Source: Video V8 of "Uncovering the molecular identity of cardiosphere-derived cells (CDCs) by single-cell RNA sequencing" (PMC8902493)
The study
The authors compare CDCs, grown from human heart biopsies, with other non-myocyte heart cells, and test in culture what extracellular vesicles (EVs) from CDCs or cardiac fibroblasts (CFs) do to several cardiac cell types.

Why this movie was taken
By file order it is the first of six CF scratch (wound healing) assays, V8–13, used as a test related to scarring. A scratch is made in a CF layer and filmed; the assay follows the endothelial one, where mitomycin C first blocks proliferation. Conditions were growth medium (positive control), serum-free medium (negative control), or serum-free medium with infant or adult CDC- or CF-EVs. Which condition this file shows is not stated; as first in the series it may be a control. The CFs may be mouse or human; the text is not explicit. Single panel, grey transmitted-light-type image, no fluorescent marker mentioned. Printed clock from day 0, 0:00 to day 2, 0:00; scale bar 500 µm.

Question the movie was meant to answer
Do the fibroblasts move into the scratched area under this condition, how far, and when?

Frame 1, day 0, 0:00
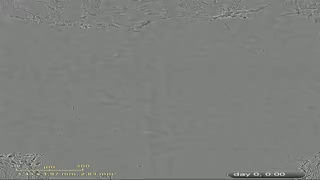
Cardiac fibroblasts, the matrix-making stromal cells of the heart, are here grown as a layer on plastic and then scratched to leave a wound. In other fibroblast cultures, cells at such an edge lose contact with neighbours on one side, polarise toward the open surface, extend actin-driven lamellipodia, grip the substrate through integrin adhesions and pull their rear forward by actomyosin contraction. They usually advance as loosely connected individuals rather than as a tight epithelial sheet. Serum factors can promote this, but which ones matter differs: in a collagen gel, a PDGF gradient attracted skin fibroblasts but not cardiac ones, which sped up with TGF-β instead [PMC6027294]. The assay asks how far the medium or EVs drive a behaviour related to scarring. If mitomycin C was used, as in the endothelial assay, closure would mainly report migration; otherwise division could contribute.

At time zero the wound is open, and essentially no spread fibroblasts occupy it. Elongated cells line one margin, where a dense, ragged band probably marks cells pushed together by the scratch. The opposite margin enters the field only at its two corners, about 1.4–1.5 mm away; between them the wound runs beyond view and is wider still, many cell lengths to cross. By its printed dimensions the field is taller than wide, so the picture is stretched about 2.4-fold along the wound. A few isolated specks in the gap could be debris or detached cells. A single frame cannot yet show migration or identify the condition.

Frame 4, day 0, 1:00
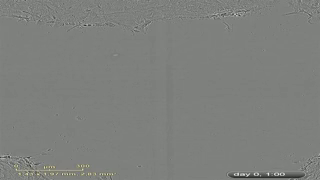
The fibroblasts have barely begun to respond: after one hour the wound is still open and neither margin has advanced measurably. A few edge cells seem to be reaching out. Along the long margin, a slender process now angles into the gap, and the thin cell below the dense band looks longer. At one corner of the opposite margin, a fine, elongated cell or process now projects beyond its neighbours. This fits early polarisation, in which actin-driven protrusion probably precedes movement of the cell body. However, the starting image is more blurred, so some of these thin structures may only now be resolved.

At that same corner the margin looks less ragged and sits slightly further back, perhaps because loosened cells are settling or detaching, or the edge is recoiling under tension. In other scratched cultures such a lag is common while cells rebuild adhesions, so this hour cannot distinguish a serum, serum-free or EV condition.

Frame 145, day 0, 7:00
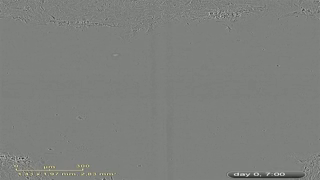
The edge fibroblasts seem to be reorganising and reattaching, with only the first local sign of migration after seven hours. Midway along the long margin, a cell or small clump rounds up by about 2:00 and stays compact until about 5:00. It then loosens, and by 6:00–7:00 faint, thin extensions reach roughly 100 µm beyond where it sat. Probably damaged or overstretched cells first contracted, then rebuilt integrin adhesions and spread through actin-driven lamellipodia; neighbouring cells emerging past the clump would look similar.

Elsewhere, the bold elongated outlines along the edge give way to finer, granular texture, and the dense band broadens, consistent with piled-up cells loosening and flattening, though a focus change may add to this. I earlier read several slender processes as reaching out, but most have since shortened or vanished, so they were more likely unstable or retracting remnants. The wound remains open, and this slow start still does not identify the condition.

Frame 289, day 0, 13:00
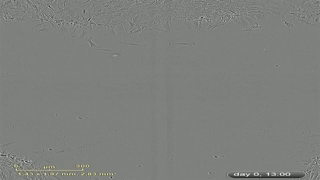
The fibroblasts have left the lag phase and begun migrating, first as individuals. The site that put out faint extensions at 7:00 sends branching cells forward by 9:00; by 10:00 they have separated from the edge, and by 11:00–12:00 another elongated cell emerges farther along. This supports the earlier reading that real migration began there. At 13:00 about four spindle-shaped or branched cells lie roughly 200–300 µm beyond the original margin.

Their bodies advance at a few tens of micrometres per hour, probably through cycles of protrusion, adhesion and rear release. One points into the gap, but the other three lie at a shallow angle to the margin and the first pair drifts sideways about as far as forward, even allowing for the stretched picture. Without neighbours they may lose part of their directional guidance.

Behind them, the layer resolves into elongated cells, many pointing toward the gap, and the margin creeps forward. Thin cells also appear beyond both opposite corners. Near one end of the long margin, a thin arched cell is replaced at 12:00 by a lobed, refractile body, with short cells there an hour later; this could be recoil or division. Elsewhere no division is evident, so migration explains most of this advance. Most of the wound remains empty and the condition unidentified.

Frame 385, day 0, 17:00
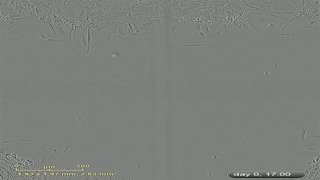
The fibroblasts are shifting from a few lone pioneers to broader recruitment along the wound edge. From 15:00, more spindle-shaped cells along the long margin turn their long axis toward the gap, consistent with polarity set by crowded neighbours behind and free substrate ahead. The branched pioneer becomes bipolar at 14:00–15:00, and by 17:00 a long cell there reaches from the margin about 300 µm into the wound.

Other pioneers gain little ground. One doubles its length to over 200 µm by 16:00, then its ends thin as the body compacts, suggesting both ends pull before one adhesion releases. It still lies along the wound at true scale, which fits weak inward guidance for a free cell. Another appears to drift back toward the margin. A third creeps up to an isolated bright body in the gap and touches it by 16:00–17:00; the body has sat in the same place since the start, so it is probably debris. Beyond one opposite corner, a branched cell emerges by 17:00, already some 300 µm ahead of the dense margin there.

No division is evident; most of the wound stays empty.

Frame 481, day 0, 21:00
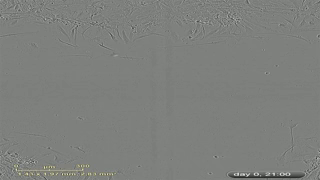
The fibroblast front is still recruiting cells, but individual cells spend much of their effort stretching and re-gripping rather than gaining ground. The long cell that led at 17:00 bows and pulls its tip back, while a curved neighbour reaches along the gap. By 21:00 a compact spindle there has left the edge, probably that neighbour after releasing its rear adhesion. Behind it, several spindles now point into the wound side by side.

Just ahead, the pioneer that had reached the bright body seems to work its way past it. A thin, pale cell lies against the body at 18:00, shows on its far side at 19:00–20:00 and lengthens beyond it through 21:00. The body itself stays put, so the fibroblast probably migrates over or around debris rather than growing out of it.

Near one opposite corner, the branched cell draws out into a forked strand over 400 µm long that points across the wound. Its tip moves only about 50 µm in four hours, so traction may be balanced between its ends, or two cells may be joined, which the length favours. The wound remains mostly empty, and no division is evident.

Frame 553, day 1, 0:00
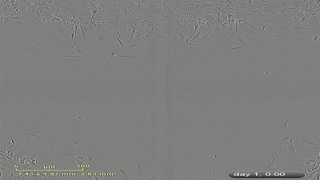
The fibroblasts spend these three hours mainly on the pull-and-release half of migration, so the front gains little new ground. The compact spindle that had left the long margin reaches the bright body at 22:00, then shortens against it. By 0:00 it is a small compact body there with short new processes. This looks like actomyosin contraction drawing in a released rear. The thin cell that had passed the body earlier stays on the far side and stretches to about 150 µm, so it is probably a separate fibroblast.

Beside it, an arched edge cell holds its bow until 23:00, then loses one half, probably because an adhesion gave way. Farther along, a long strand gives way to a shorter, branched cell.

Near the opposite corner, the forked strand kinks at 22:00 and has separated by 23:00 into several pieces, which favours my earlier alternative of joined cells, though breakage is possible. At the other corner, a cell compacts at 23:00 and a thin cell lies there an hour later; no daughter pair is clear. After a day, most of the wound remains empty.

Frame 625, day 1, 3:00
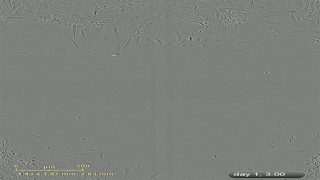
The fibroblasts are turning scattered protrusions into a loose leading row, though they gain only a little ground. Midway along the long margin, the forked cell that reached furthest shortens after 0:00, while neighbours come up beside it. By 3:00 several spindles and branched cells share nearly the same front, which suggests that cells behind keep filling space as leaders pull in. A compact body there advances steadily with them, at about 35 µm per hour. It could be a rounded cell or material carried by a neighbour; no daughter pair appears.

At the bright body, the compact cell flattens by 1:00. The thin cell beyond pulls back toward the body by 3:00 while strands remain on the other side, so this looks like one end losing grip. Near one end of the long margin, another long strand also shortens by 1:00.

From the opposite side, cells become more prominent between the corners, so that hidden margin is probably advancing too. Most of the wound remains empty.

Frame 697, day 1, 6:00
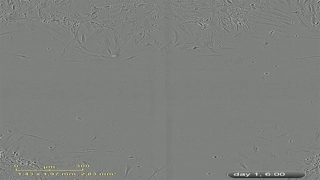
The fibroblasts are consolidating their loose leading row, while individual cells still cycle through extension and recoil. Ahead of the row, two short spindles appear at 4:00 and give way to a long, thin strand by 5:00; only its nearer part remains clear at 6:00, so reach again exceeds stable gain. The compact body there makes most of its advance by 4:00, then slows while alternating between elongated and compact. This favours a weakly spread living fibroblast over carried material, and no daughter pair appears.

At the bright body, a thin process lies alongside by 4:00, and by 6:00 a separate spindle sits just beyond it. A cell has probably released its rear and moved on, using the body as a waypoint rather than a barrier.

From the opposite side, a small, flat cell turns its long axis across the wound at 4:00, dipping briefly toward its margin, then moves inward and is a spindle a few tens of micrometres deeper by 6:00. It repolarises first and gains ground afterwards. Branched cells between the corners become more distinct, supporting advance from that hidden margin. The central wound remains empty.

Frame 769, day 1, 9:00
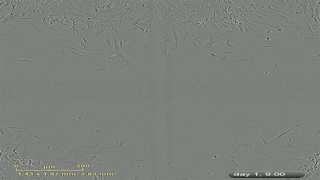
The fibroblasts are now turning reach into real ground: both sides of the wound advance, most clearly after 8:00. At the bright body, a branched cell spreads alongside by 8:00 and two spindles lie beyond it by 9:00, carrying the front about 100 µm deeper. Cells have apparently completed rear release, which the earlier stretch-and-recoil cycles often failed to do.

In the leading row, the compact body elongates by 8:00 and trails a thin process as it moves deeper, strengthening the case for a living fibroblast. Crescent-shaped cells behind it probably carry broad lamellipodia.

From the opposite side, the small cell that had turned toward the gap stretches into a dark spindle by 8:00, then draws in to a small flat body at 9:00, some 50 µm deeper. This is a complete cycle of reach, rear release and advance. A branched cell follows nearby. Near the long margin, one compact cell has a compact partner by 7:00. Either could be division, but migrating neighbours are equally plausible. The central wound remains empty.

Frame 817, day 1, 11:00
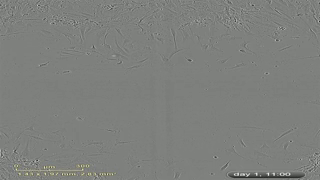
The leading fibroblasts move quickly, but the fastest go mostly along the wound, so the front deepens only modestly while more cells fill the ground just behind it. The spindles that passed the bright body separate: one travels about 170 µm in two hours parallel to the margin while drifting only some 30 µm inward, and a lone spindle farther along heads obliquely toward it. With no neighbours to steer them, free cells probably keep following their own long axis.

In the leading row, the compact body stretches into a thin spindle by 10:00, then contracts by 11:00 beyond where its process had reached. I earlier called that process trailing, but the body moved toward it, so it was probably the leading end. Actomyosin contraction then likely freed the rear. The crescent-shaped cells behind give way to branched ones, suggesting that broad lamellipodia split into narrower protrusions.

From the opposite side, two cells elongate along the gap, while a branched cell compacts into a spindle without advancing. A long spindle nearby stays anchored. No division is clear, and the central wound remains empty.

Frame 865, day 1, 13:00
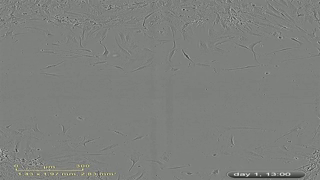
The fibroblasts are polarising toward the gap again, but many reach forward without carrying the cell body with them. In the leading row, the compact body sends a long, thin process into the wound by 12:00. By 13:00 this has shortened to a thicker spindle, while the body has slipped about 50 µm back toward the margin. The front adhesion probably failed to outpull the rear, unlike the previous cycle.

Beside it, the arched cell swings its long axis toward the gap, and a small branched cell lies just ahead by 13:00; it may be a neighbour the arch had overlapped. Farther along, a branched cell stretches a process inward until it spans about 250 µm. Past the bright body, a small compact cell advances modestly as it lengthens, while the outermost spindle still slides along the wound.

From the opposite side, a branched cell becomes distinct at the front by 12:00 and a spindle moves inward, but a compact cell backs away and the long spindle stays anchored. No division is clear; the centre remains empty.

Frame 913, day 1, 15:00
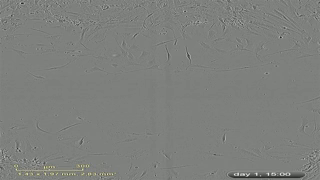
The fibroblasts' front is becoming more connected, although mostly by cells stretching along the wound. Just ahead of the compact leader and beyond it, a long spindle and a shorter neighbour form an almost continuous strand by 14:00, about 330 µm long, which persists at 15:00. Its near end meets the tip of the compact leader, whose long axis swings toward the gap while its body stays where it was. They could be making cell–cell contacts or merely overlapping. Beside the leader, a pale branched neighbour becomes triangular, then a narrow, dense spindle by 15:00, consistent with actomyosin drawing in its broad protrusions. Another front cell flattens, so spreading and contraction continue side by side.

From the opposite side, a branched cell stretches into a long spindle and its neighbour arches, mostly without forward gain. The long, anchored spindle has largely shortened toward a compact cell, suggesting lost grip at one end. At the field's side, an elongated cell now reaches mid-gap, probably entering from beyond view. Most of the centre remains empty, and no division is clear.

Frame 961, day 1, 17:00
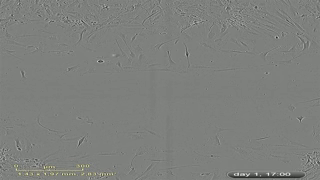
Several leading fibroblasts are now lining up along the wound, and one cell has rounded in a way not clearly seen at the front before. Strands spread either side of the compact leading cell until they span about half a millimetre. Its neighbour joins this line at 16:00, then appears to let go by 17:00, and the strand ahead of the leader resolves into two overlapping spindles. This favours passing contact over the stable junctions I considered at 15:00. The compact cell lengthens inward while its body stays put.

Where a flat, branched cell lay nearby, a compact, highly refractile body appears by 17:00; at true scale it is nearly circular. Mitotic rounding is the best explanation so far, but a detaching cell would look alike; only paired daughters would decide. Farther along, two long spindles shorten, consistent with rear release.

From the opposite side, the once-anchored cell stretches to nearly 200 µm by 16:00, then contracts to a compact three-armed cell some 80 µm deeper, probably freeing its rear at last. The central wound remains mostly empty.

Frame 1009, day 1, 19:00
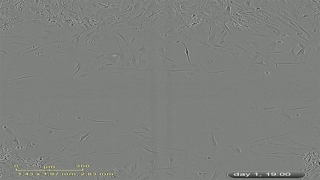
The fibroblasts may now be adding cells by division as well as migration. The refractile round cell elongates by 18:00, and by 19:00 a thin spindle and a pale, branched cell lie where it rounded. Re-spreading rules out simple detachment and fits mitotic rounding followed by two daughters. The pair was not seen separating, however, and neighbours were close by. Near the long margin, another round cell also flattens, without clear daughters.

Elsewhere, contraction gives way to spreading. An outlying compact cell flattens, then draws out along the wound, while a branched cell beside it gains a faint neighbour farther inward. The compact leader stays anchored and its inner process shortens slightly.

From the opposite side, the three-armed cell flattens and shifts along the gap, leaving a small body nearby, perhaps a daughter or a separate cell. A small cell ahead becomes a spindle and travels up to about 100 µm, mostly along the wound; the elongated cell entering mid-gap follows. The central strip remains empty.

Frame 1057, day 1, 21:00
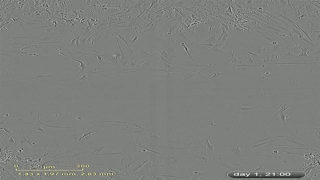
The leading fibroblasts are remodelling their shape and grip, with more travel along the wound than across it. The outlying spindle slides about 60 µm along the gap, and a spindle from the opposite side moves about 100 µm. Farther along the front, a thin spindle contracts into a short, branched cell and gains a few tens of micrometres inward.

The branched outlying cell lengthens by 20:00, then bows into a long arc with a thick body by 21:00, while its pale neighbour compacts into a small spindle. The compact leader keeps its inner process, but its body shifts back toward the margin, so the rear adhesion probably still outpulls the front.

From the opposite side, the long cell entering mid-gap draws in by 20:00, leaving two compact, branched bodies together an hour later. They probably met rather than divided, since two cells were already there. New refractile, rounded cells appear on both sides by 20:00; without daughters, mitosis remains only possible. The central strip is still empty.

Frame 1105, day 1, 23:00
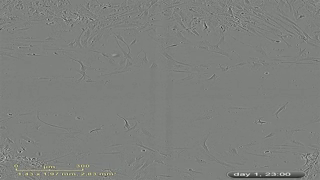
The fibroblasts are re-choosing their direction after contraction or contact, which moves individual cells but barely shifts the front. The compact leader finally loses its inner process by 22:00 and collapses to a compact body near its rear, now some 160 µm behind the deepest point it held at 11:00. An hour later it re-spreads along the wound, several tens of micrometres to one side. Its front adhesion probably failed, so actomyosin pulled it backward before it repolarised.

From the opposite side, the paired cells in mid-gap part. One remains as a spindle, while the other travels about 100 µm along the wound, slightly backward, and becomes branched. This supports a meeting rather than division and resembles contact inhibition of locomotion, first described in embryonic heart fibroblasts, in which colliding cells collapse their protrusions and repolarise away [PMC4761371]. Farther along that side, a long strand shortens by 22:00, then its thickened body points into the gap by 23:00.

The arched cell and its small neighbour stay in contact. A dark, compact body appears near the long margin, but no daughters confirm mitosis. The central strip remains empty.

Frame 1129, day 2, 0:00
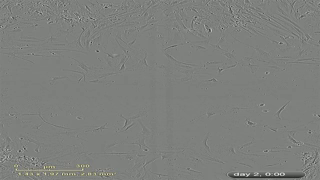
The fibroblasts end the two days still remodelling their grip, with the wound sparsely invaded but not closed. On the opposite side, two small refractile bodies appear about 70 µm apart at the front, where neither was visible an hour earlier. They could be daughters of a cell that rounded and divided between frames, but no mother is seen. Isolated round bodies also appeared in the empty gap on day 0, at 11:00 and 15:00, without a parent, and then lay still for many hours, so two settling cells are at least as likely.

Nearby, a branched cell slides along the wound and compacts, while a faint neighbour becomes a distinct branched cell. Across the gap, the leading compact spindle flattens into a three-cornered cell with little net travel, and the arched cell loses its thick body, leaving thin, separate strands, as if contraction had relaxed.

Scattered cells now occupy much of the cleared zone, but a central strip at least 0.2 mm wide stays empty. Fibroblasts here clearly migrate, yet repeated recoil and travel along the wound probably limit closure, and the wound was wide to begin with; the condition cannot be inferred without the matched controls.

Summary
Cardiac fibroblasts in this layer respond to lost neighbours by entering the gap mostly as individuals, through repeated protrusion, adhesion, contraction and rear release. Actin, integrins and actomyosin presumably drive this, but are inferred from cell shape. For about 7 hours the edge cells mainly reorganise, rounding, loosening and re-spreading. Single cells leave the long margin from 9:00–10:00, lie some 200–300 µm out by 13:00, and more turn toward the gap by 17:00. Around day 1, 0:00, contraction often cancels reach and little ground is gained. A loose leading row forms by day 1, 3:00, and both sides advance clearly by 9:00. The long-margin front keeps deepening until about day 1, 15:00, then slows as cells slide along the wound, recoil or change direction after contact. By day 2, 0:00, spindle-shaped and branched cells are scattered through much of the cleared zone, while the dense layers behind have moved little and a central strip stays empty. Some cells may have divided late, but none was seen separating into daughters.

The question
The movie partly answers it. The fibroblasts do move in: the gap is empty at day 0, 0:00, the first cells are free of the long margin by 10:00, and scattered cells lie ahead of both sides at day 1, 9:00. The deepest cells from the long margin lie about 0.27 mm beyond the original edge at 13:00, 0.4 mm at day 1, 0:00, 0.5 mm at 9:00, 0.6 mm at 15:00 and just over 0.6 mm at day 2, 0:00, a mean of roughly 15 µm per hour after the lag. That is about 40% of a visible gap 1.4–1.5 mm wide, and leaders from the opposite side come within about a fifth of the gap of them. The wound does not close, but it is a wide one, so closure alone understates how far cells moved. Occupancy ahead of the margin is higher than in the next movie of the series (supplementary file 10) and well below a denser layer (file 13). Those movies are unlabelled too and their layers differ, so the condition, and any effect of serum or EVs, cannot be judged.

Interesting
1. The fastest free cells often travel along the wound: one covers about 170 µm in two hours by day 1, 11:00 while gaining some 30 µm inward. Yet once the 2.4-fold stretch of the picture is removed, cells near the margin mostly point into the gap, and those further in show no consistent alignment along it. So scratch grooves in the plastic look less likely than a loss of inward cues in isolated cells. I am confident of the travel, not of its cause. Tracking in correctly scaled movies, comparing scratches with removable-insert gaps, would test this.

2. Reach often fails to become travel: the compact leader holds a long inner process from day 1, 12:00 yet its body slips back about 160 µm between 11:00 and 22:00, when the process is lost. Front adhesions may be weaker than rear ones. I am confident of the recoil, not its cause. Paxillin imaging, traction force microscopy, graded fibronectin and mild myosin inhibition could test it.

3. Division may contribute. A flat cell rounds into a nearly circular, refractile body at day 1, 17:00 and gives way to two nearby cells by 19:00; this is the best candidate, with moderate confidence. The paired bodies at day 2, 0:00 are weaker, since isolated bodies settled in the gap earlier. A nuclear marker filmed every few minutes, EdU labelling, and comparison with and without mitomycin C would decide.

